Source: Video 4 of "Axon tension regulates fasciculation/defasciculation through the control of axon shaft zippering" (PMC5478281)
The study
The authors grow small explants of olfactory epithelium from embryonic day 13.5 Swiss mice on a flat surface coated with poly-L-lysine and laminin. Unbranched axons of olfactory sensory neurons grow out and form a network of single axons and bundles. The authors film this network and study the mechanical forces acting in it, including axon tension and adhesion.

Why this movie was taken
It looks at a growth cone, the motile tip of an axon, and its contact with the substrate in an established network, probably after about 2 to 3 days in culture. No drug is mentioned for this movie. It is label-free transmitted light (DIC or phase contrast; which one is not stated), so grey levels report no marker. Single panel. The printed clock runs from 0 to 121 min, about one image per minute, with each image repeated about three times in the file. Scale bar 10 µm. A white arrow is present in the last frame; the paper does not explain it.

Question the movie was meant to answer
How do a growth cone and its contact with the substrate behave over about two hours, and what do the connected axons do meanwhile?

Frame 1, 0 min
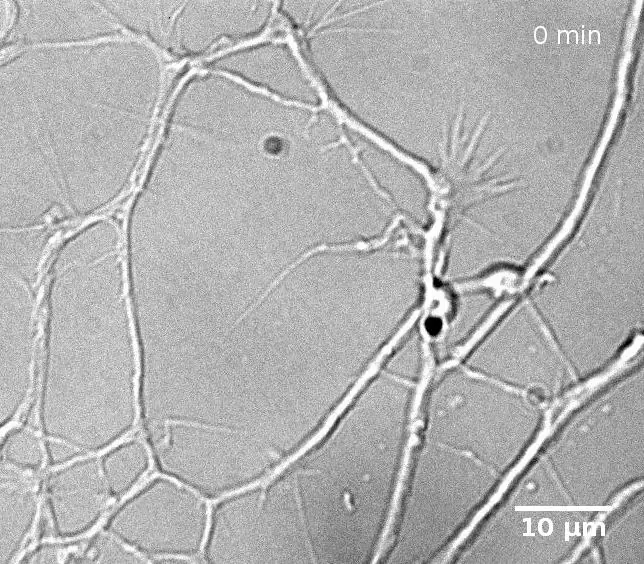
Olfactory sensory axons have zippered together here into a network of single shafts and thicker bundles on laminin. In such cultures, axon-axon adhesion favours zippering, while axon tension, generated partly by actomyosin, tends to shorten shafts and pull junctions apart; the fairly straight segments meeting at Y-shaped junctions fit that balance. At an axon's tip, the growth cone extends actin-filled filopodia. In other neurons, integrins bind laminin and couple to rearward-flowing actin, so myosin-driven traction pulls on the axon. The movie asks how long such a grip lasts, and what the connected axons do as it changes.

The growth cone is now spread and apparently attached: about ten filopodia, several micrometres long, fan from a thin, low-contrast base onto open substrate. It sits at the outer corner of a sharp bend between one shaft running up to the network and another running down to a thick, rounded swelling, possibly a cell body or debris caught at a junction. Tension in those two arms should pull the corner inward, so the growth cone is probably anchoring it by pulling outward; a single frame cannot show force. Which arm is its own axon is unclear. On the inner side, thin side processes, one tapering onto bare substrate, may be exploratory or residual contacts.

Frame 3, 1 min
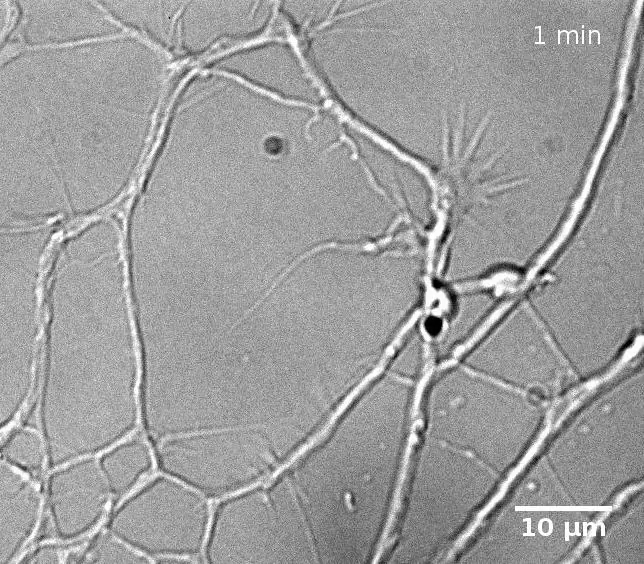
The growth cone keeps its grip over this minute while its filopodia turn over. The fan still spreads from the outer corner of the bend, but individual filopodia have changed angle and length, as expected if actin polymerises at their tips while rearward flow draws filaments back. The corner and its two arms have barely moved, so whatever pull the shafts exert is still balanced, probably by adhesion at the growth cone's base rather than by any single filopodium.

On the inner side, the long tapering process has drawn back toward the shaft by roughly 1 µm, and the bead along it has shifted the same way. This suggests it is weakly attached and retracting, though one interval cannot exclude a brief fluctuation. Elsewhere, a fine process at the lower-left junction has lengthened and straightened across open substrate toward the diagonal bundle, which now bears more short, filopodium-like side protrusions. The shafts therefore also explore, while the main junctions hold.

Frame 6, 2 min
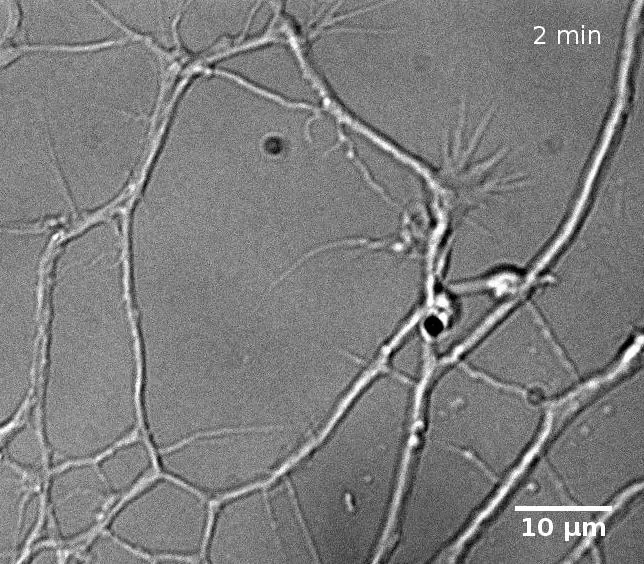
The inner side process is now clearly being withdrawn, and faster than before. Its tip and its bead have each moved roughly 3 µm toward the shaft in this minute, against about 1 µm in the last, which supports retraction over a brief fluctuation. Because tip and bead travel together, the process is probably being reeled in whole, by actomyosin contraction or residual tension, rather than simply shortening at its tip. The slack seems to collect at its base, where the loose side branches have gathered into a compact tangle.

The growth cone on the outer side still holds the corner while its filopodia keep turning over, so this withdrawal has not disturbed the grip.

Elsewhere, a fine link between two bundles has gone from straight to wavy although its ends stayed put. It has probably lost tension or gained length, while the thick shafts remain straight. The lower-left process has extended slightly further, but most of the short protrusions on the diagonal bundle facing it have gone.

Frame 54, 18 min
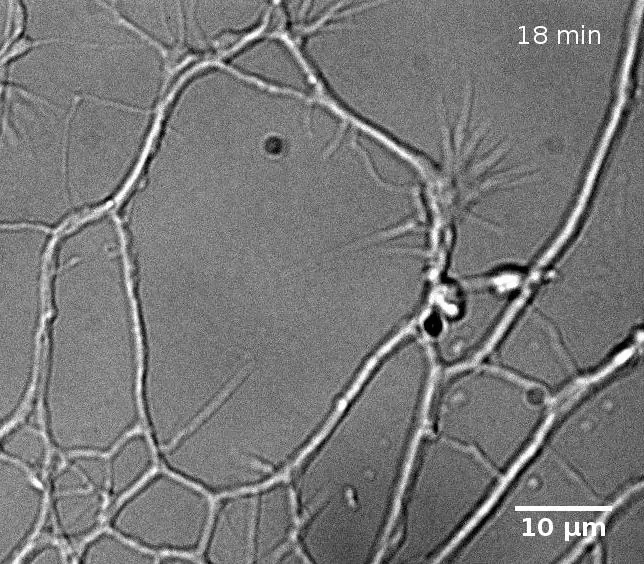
The growth cone has now kept its grip for 18 minutes. Its filopodia have been replaced repeatedly, yet the corner has stayed within about a micrometre, so adhesion outlasts any single filopodium. On the inner side, the withdrawing process has given way to straight, filopodium-like spikes: that flank remains protrusive and is not simply retracting.

Meanwhile the network rearranges. The wavy fine link below the swelling has straightened and shortened by roughly 2 µm; its attachment has moved toward the opposite bundle, kinking the thick bundle it joins. The link has probably regained tension, so its slackness was temporary; local zippering could also move the junction. The small cross-link beside the swelling disappeared between 12 and 15 min, while a fine process below, which at first seemed to stop short, now bridges two bundles.

The lower-left process did reach a partner, but only briefly. By 3 min it had crossed about 20 µm of bare substrate to the diagonal bundle near the swelling; by 4 min it had let go and swung away, and by 5 min it had collapsed before regrowing without contact. A single fine tip therefore adheres weakly. The bright swelling shifted around its fixed dark spot and back, favouring a live, motile or blebbing cell over inert debris.

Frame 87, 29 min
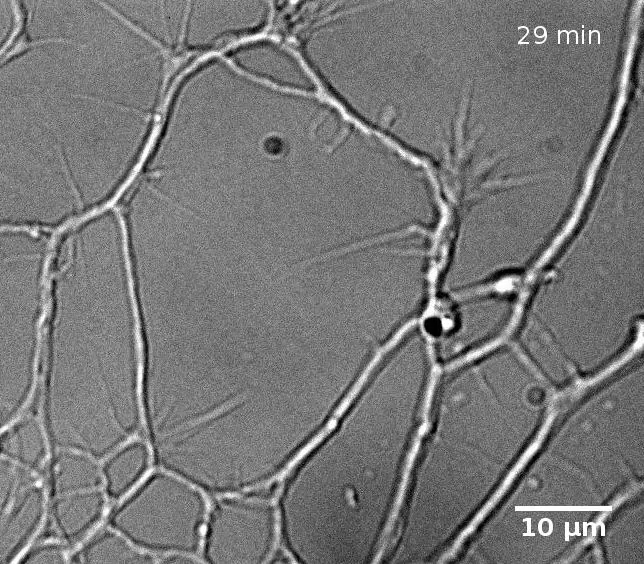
The growth cone still holds its corner at 29 min, but its base is being remodelled. The loose strands beside the corner have partly merged into a smoother shaft, probably by zippering or reabsorption of slack. A fine strand that hung across the angle between upper arm and corner shows zippering more directly: between 20 and 25 min its free span swung up and lay down along the upper arm. The filopodial fan has narrowed, and its base now lies about 2 µm farther along the lower arm, where the shaft bows outward. The hold has therefore probably shifted along the shaft rather than failed. On the inner flank, the long spike lengthened by about 23 min and stayed extended, so that side still probes the substrate without visibly dislodging the corner.

Below the swelling, the fine link's junction has moved roughly 3–4 µm up the thick bundle, much of it in the last two minutes, sharpening the kink. The taut, shorter link fits pulling combined with local unzippering or junction sliding. The lower bridge thinned after 22 min but still spans the gap, so that contact has lasted. The lower-left process collapsed again by 21 min and regrew by 27–29 min, repeating its exploratory cycle.

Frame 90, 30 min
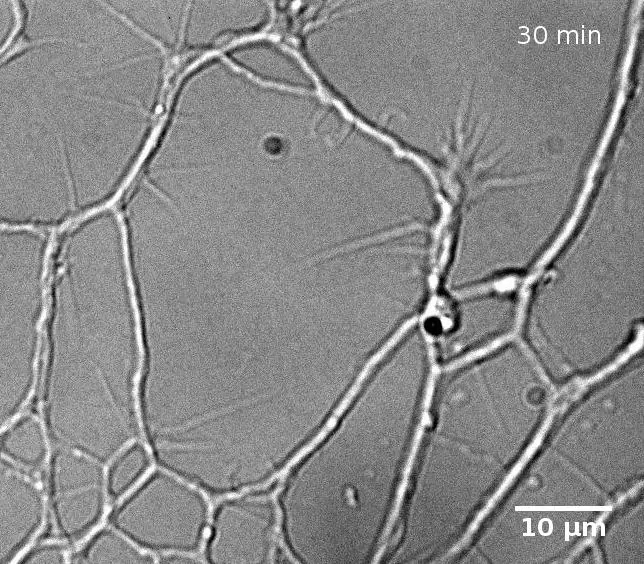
The pull on the thick bundle below the swelling continues: its kinked junction has moved almost 1 µm toward the opposite bundle, while the fine link between them has shortened by about as much and stayed straight. The link's far end has hardly moved, so the thick bundle is yielding. This fits tension, perhaps from actomyosin contraction, or zippering at the junction. A faint neighbouring process now lies closer to the link, but the two have not visibly merged.

The growth cone keeps its hold as its filopodia change angle and again fill the fan more evenly. Below it, the arm toward the swelling still shows strands with a gap between them, so zippering there is incomplete.

The lower-left process has thinned and spread into finer spikes, one reaching roughly 3 µm farther over bare substrate, plausibly rapid filopodial extension. It has met no partner since its brief contact at 3 min.

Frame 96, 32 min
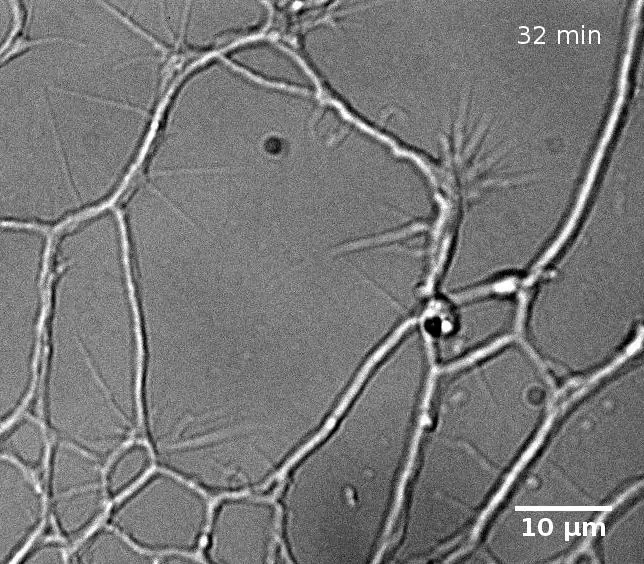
Zippering is now directly visible below the swelling. The faint process lying beside the fine link met it at the upper junction by 31 min. By 32 min the two share one path for roughly half their length, before diverging in a Y toward the facing bundle. A fork advancing about 3–4 µm in a minute fits axon-axon adhesion pulling aligned neighbours together; it is faster than the 0.2–1 µm/min typical of spontaneous zippering in this kind of culture (PMC4699001), perhaps because the two strands were already close and nearly parallel. The kink at the link's other end, on the thick bundle, has not moved further, so the earlier pull is balanced for now, or the link is only pausing.

The growth cone still holds its corner with a full fan of filopodia. The strands in the arm below it now look more closely merged. On the inner flank the long spike shortened by roughly 3 µm, almost all after 31 min, without moving the corner, so that spike is probably not the main anchor.

The lower-left process has pulled in its longest spike by about 4 µm while sprouting shorter ones, again without finding a partner.

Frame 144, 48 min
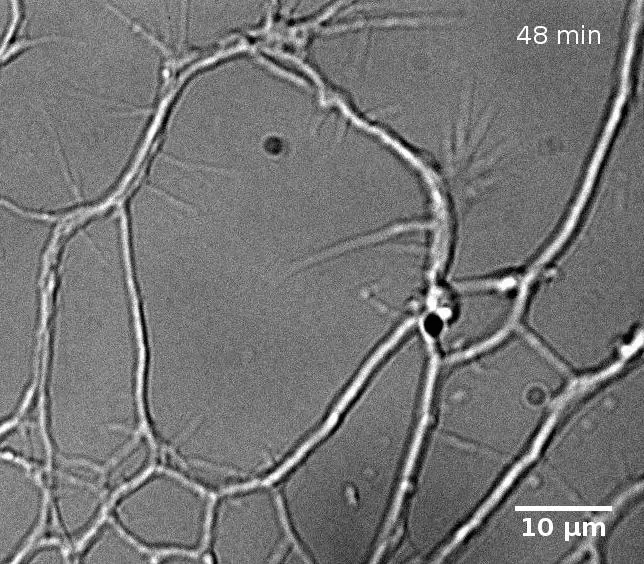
The growth cone still holds the shaft out, but its grip may be loosening. Its filopodia are fewer and fainter, and the angular corner has rounded into a smooth outward arc as the lower arm's strands merged. The load is probably more spread along the shaft, through zippering, slack uptake or a weaker local anchor. On the inner flank, the long spike has lengthened by about 4–5 µm, so that side is extending again.

The lower-left process has made a second, longer-lived contact. It lengthened by 37 min, curved onto the foot of the diagonal bundle by 40 min, then straightened and settled toward the neighbouring bundle, as expected if contact, tension and adhesion act in turn. The loop above the growth cone's upper arm has also narrowed as its fork advanced 3–4 µm, about 0.2 µm/min, at the slow end of zippering speeds in such cultures (PMC4699001).

Below the swelling, the link's Y closed by 34 min; its junction on the facing bundle then moved up that bundle by only about 1 µm. At its other end, a split opened at 38–42 min and resealed by 44–45 min.

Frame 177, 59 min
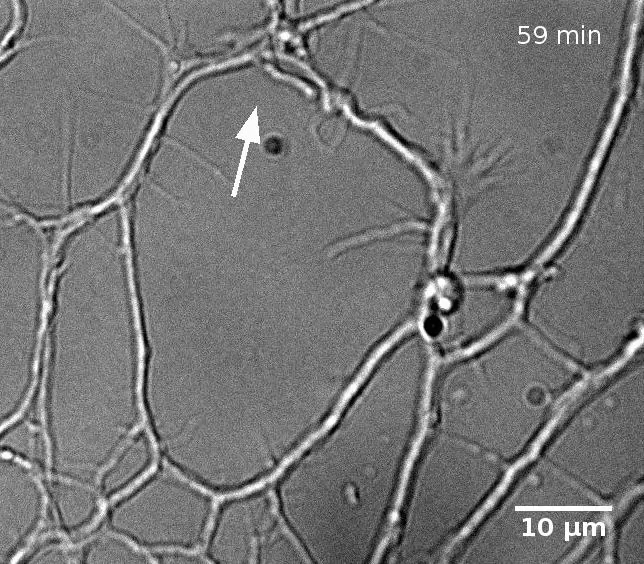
The growth cone keeps its hold, and my reading at 48 min of a loosening grip now looks less likely. Its filopodia are shorter but again fan outward clearly, and the rounded arc has sharpened back into a corner with little net displacement. The lower arm's strands have partly separated again from about 55 min, so their merger was reversible. That fits a balance in which adhesion sets how narrow a fork stays: in such cultures shaft tension is about 1 nN and axon-axon adhesion about a tenth of that (PMC4699001), so a small change in angle or tension can open a fork.

Inner-side contacts yield instead. The long process swung and bowed, then shortened by roughly 3–4 µm after 57 min, probably by losing its distal attachment. The bead-tipped process beside the swelling folded upward and disappeared against it by 57 min, without moving the corner.

At the network node above, long filopodia withdrew as its spread edge compacted by 53 min, probably through contraction, leaving one thick shaft running outward. The arrow, present from 53 min, points near the small loop there; its inner strand looks less clearly joined toward the growth cone, but detachment is uncertain. Lower left, neighbouring strands have drawn together, consistent with zippering.

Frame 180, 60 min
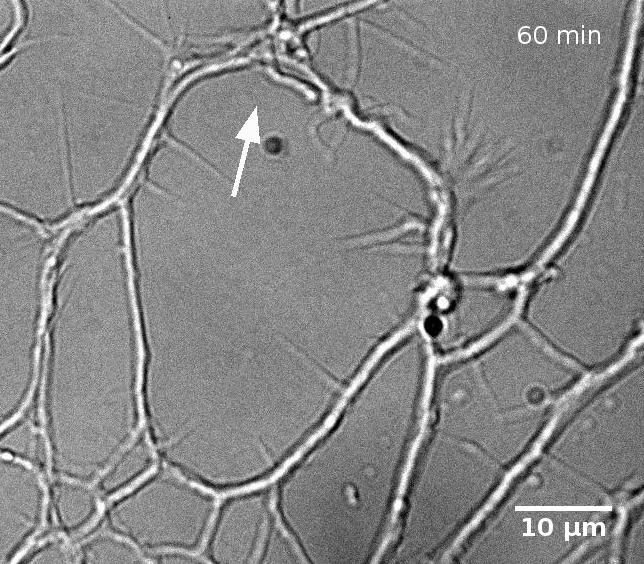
The axon shafts send out new filopodia while the growth cone keeps its grip. The diagonal bundle left of the swelling has put a straight spike roughly 7 µm onto bare substrate within this minute, probably by rapid actin polymerisation. Below the swelling, a short stub has lengthened to about 6 µm while a fine spike from the facing bundle approaches its tip; contact is uncertain. The fine bridge just below them has bowed, so it has probably lost tension or gained length.

At the upper node, a fine process only faint a minute ago now runs about 7 µm from the thick outgoing shaft to the growth cone's upper arm, apparently touching it: a new bridge between two axon paths.

The growth cone's fan is still full and its corner has hardly moved. On the inner flank, the long process has drawn back a further 1–2 µm but now divides into finer spikes, so that flank is protruding as well as retracting. The gap between the lower arm's strands has narrowed again, consistent with re-zippering.

Near the arrow, the inner strand has not visibly changed, so detachment remains unproven.

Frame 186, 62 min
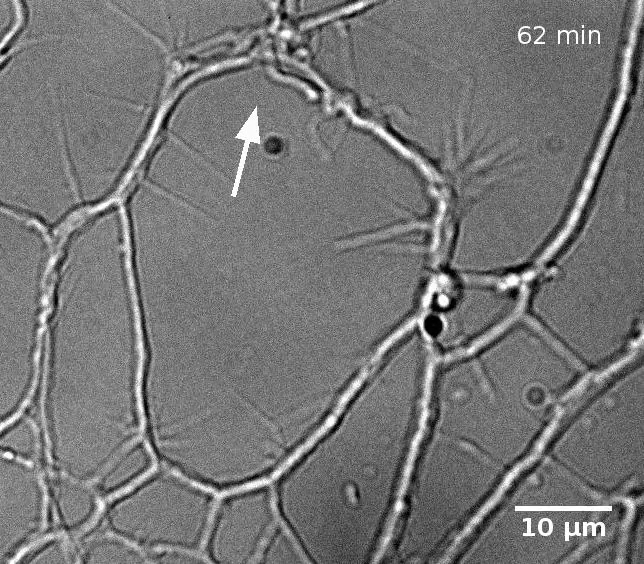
Most of the network's filopodia keep searching without gaining a partner, but the new bridge at the upper node has held. Its fine process still joins the outgoing shaft to the growth cone's upper arm at 62 min, so this contact has outlived the others made in these minutes.

The fine link below the swelling regains a straight path: it was wavy at 61 min, and by 62 min it is straight, its junction on the bundle nearer the swelling having shifted about 1 µm away from the swelling. Its overall span has hardly changed, so it probably took up slack through tension, local zippering or both.

The diagonal bundle's 7 µm spike shortened by 61 min and is gone by 62 min, while another spike grew nearer the bundle's foot. The stub below the swelling drew back to roughly 4 µm as the facing spike vanished, so no stable contact formed. Along the left bundle, one filopodium grew by about 5 µm over the two minutes, plausibly by actin polymerisation outpacing rearward flow.

The growth cone keeps its fan and corner. The inner process straightened and extended slightly, ending its withdrawal for now. The swelling's rounded part shifted sideways, exposing the shaft beside it. Near the arrow, the strand is unchanged.

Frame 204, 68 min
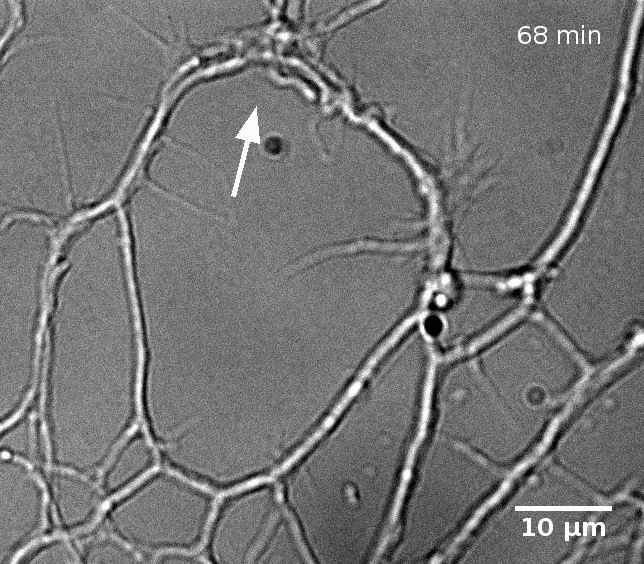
The growth cone's hold is now giving way a little. The corner stayed put until about 64 min, then rounded and moved roughly 1 µm inward by 68 min. Its filopodia are fainter but still fan over much the same ground, so shaft tension has probably stretched or slipped part of the anchor rather than freed it; the earlier rounding reversed, so this may too.

At the upper node, the bridge to the upper arm has zippered. Its process thickened by 63 min, then swung down against the arm from 64 min, the gap between them closing almost completely by 68 min while its upper attachment slid roughly 3 µm toward the node. A filopodium-like contact thus became part of a bundle in under ten minutes.

On the inner flank, the process lengthened by 5–6 µm at about 1 µm per minute, merging its finer spikes into one curved strand, more like a growing tip than flickering filopodia.

At the far-left junction, the outgoing arm curled while the junction shifted about 1 µm the other way, as expected if that arm lost tension. The stub below the swelling curled, collapsed and regrew to about 8 µm, still short of the facing bundle. Near the arrow, the inner strand is wavier, so probably slacker.

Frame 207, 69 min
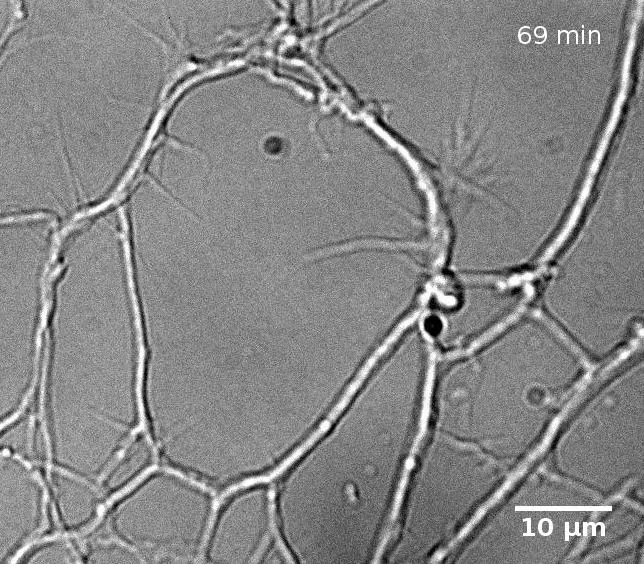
The shaft is straightening away from the growth cone without freeing itself. The corner has rounded into a smoother arc and drawn in by at most about 0.5 µm, while a thin strand still points back toward the filopodial fan, which stays out on the substrate with one longer outer filopodium. The distal contacts are therefore probably still attached, with tension thinning their tether to the shaft.

My suggestion that the inner process was a steadily growing tip now looks weaker: it lost about 2 µm within this minute, so it is again retracting or has released a distal contact.

The far-left arm, curled at 68 min, is straight again, and the inner strand where the arrow pointed is less wavy, so both have probably taken up slack. Below the swelling, the stub has swung away from the facing bundle and now curves down alongside its own bundle, toward the foot of the lower bridge. That bridge has frayed into more than one fine strand near the facing bundle, perhaps because a filopodium is joining it. At the bottom of the network, a Y-fork moved about 1.5 µm away from its junction, consistent with zippering.

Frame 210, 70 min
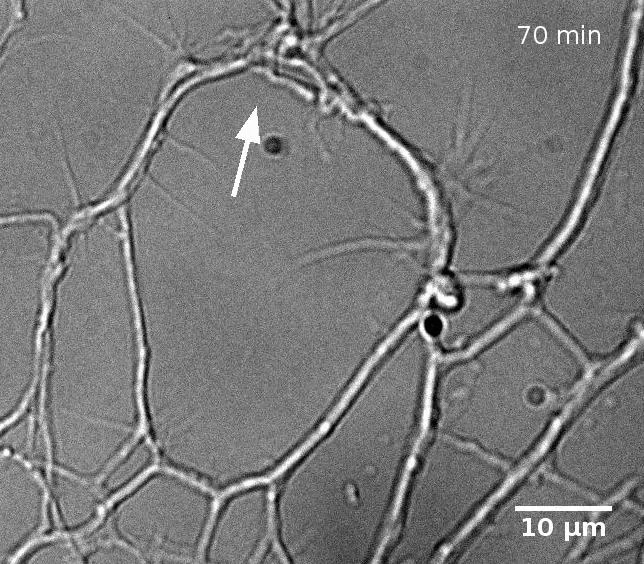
The growth cone still has not let go, but its connection to the shaft is probably thinning. The corner has not moved measurably in this minute. Its filopodia stay out on the substrate but are fainter, and the zone joining them to the shaft is harder to follow. This fits distal contacts that hold while shaft tension stretches the base between them.

On the inner flank, the process has regained about 1 µm and curves more, so its loss at 69 min is better read as a fluctuation than as the start of withdrawal.

Below the swelling, the lower bridge has drawn its frayed strands back into one thicker, straighter line, as expected if they zippered together or came under tension. The stub above it still curves beside its own bundle, with its tip near the bridge's foot and no contact with the facing bundle. On the left arm, just above the loop's lower-left corner, a thin filopodium facing away from the loop has extended about 3–4 µm over bare substrate. The arrow reappears, pointing at the inner strand of the loop, which shows no clear break.

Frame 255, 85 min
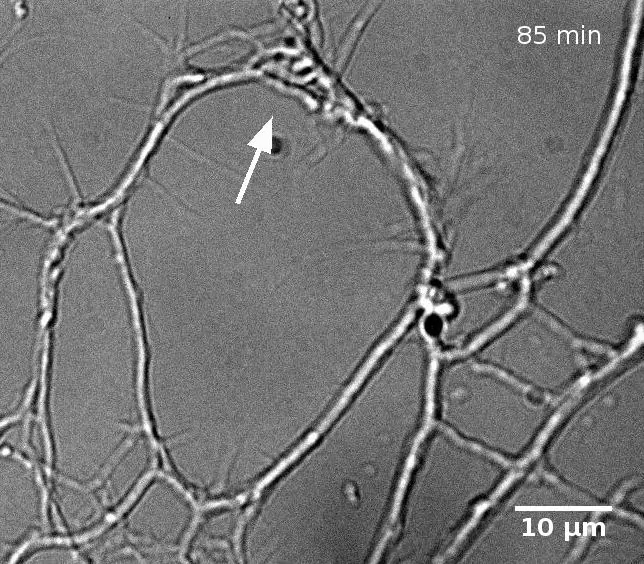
The growth cone is losing its activity and its leverage. Filopodia that were replaced within minutes earlier now hardly change shape from about 70 min on and have faded strongly, while the corner has flattened into a smooth arc about 1 µm farther inward, mostly after 80 min. This resembles retraction-fibre retreat in NG108-15 growth cones, where filopodia stay attached, straight and stable as the rest withdraws (PMC3705140); a stalled growth cone is an alternative. The lower arm's strands have closed into one thinner shaft, so tension and zippering probably straighten it together. On the inner flank, the thick process shortened by 75 min and gave way by 77 min to several thin filopodia, so its consolidation did not last.

Below the swelling, the lower bridge has become thicker and straight, kinking the bundle it joins from about 77 min, consistent with tension and perhaps axon-axon reinforcement. A second bridge formed above it by 81 min. At the loop's lower edge, both Y-junctions slid roughly 2.5–3.5 µm toward the lower-left corner, as expected if the force balance shifted.

At the upper node, strands have opened into small loops, suggesting partial unzippering; the inner strand by the arrow remains joined.

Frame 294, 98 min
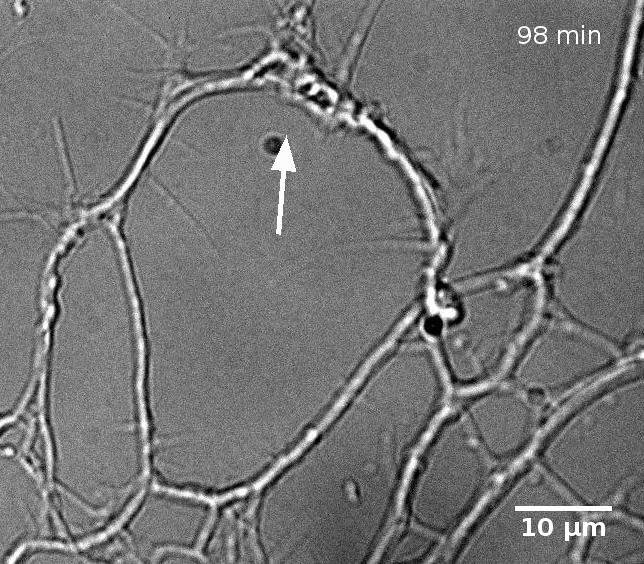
The balance of pull below the swelling has shifted. The shared shaft leaving the swelling has lengthened as its Y-junction moved about 4 µm away, slowly at first and faster after 93 min. This fits the two bundles beyond zippering together, helped by tension in the bridges toward the facing bundle. The upper bridge has shortened, while the lower one has thinned, so load has probably passed between them.

The growth cone's fan is now static: its faint lines keep the same shape and place from about 88 min, although filopodia elsewhere in the network still move. They are probably fibres or membrane left attached to the laminin rather than protruding filopodia. The shaft sank a little further inward until about 89 min and then bowed back by 0.8 µm, with its strands partly separated again, so its position still fluctuates without renewed filopodial activity.

At the far-left junction, the outgoing arm has thinned and the corner has rounded, as expected if that side pull weakened. The upper node's small outer loops have closed, consistent with re-zippering. At the large loop's lower edge, the link between its junctions has lengthened and straightened.

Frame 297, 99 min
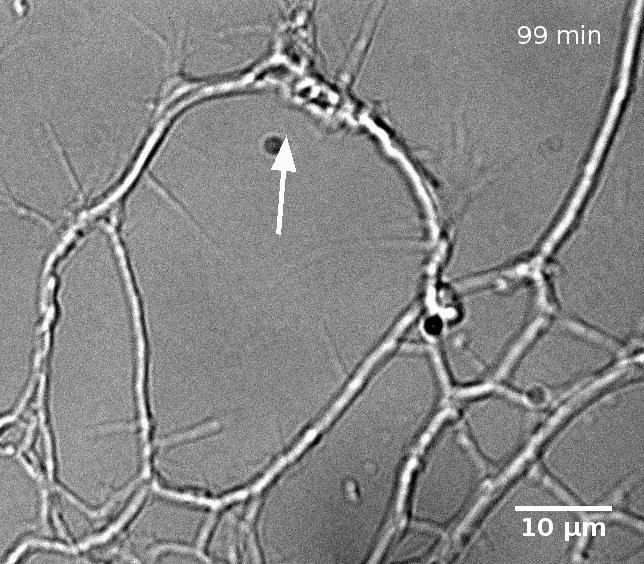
The bundle below the swelling is probably being pulled straight between its side links. It curved smoothly at 98 min; now it runs as straight segments with a sharp kink where a side link from the facing bundle joins, the kink lying about 0.5 µm farther out. From that kink, the upper bridge has become straight and distinct up to the small round particle, which has stayed fixed on the substrate throughout. Rising tension or loss of slack fits both changes; a focus shift could add to the bridge's contrast.

Axon shafts are also protruding. Just above the loop's lower-left corner, the left arm has extended a blunt process about 6–7 µm into the large loop within this minute, wider than the usual filopodia, and the diagonal bundle has a new fine spike. Rapid actin assembly is the likely cause.

The growth cone's site shows the contrast: its faint, unchanging fan lies outside an almost unmoved shaft, attached to the substrate but with no sign of new protrusion.

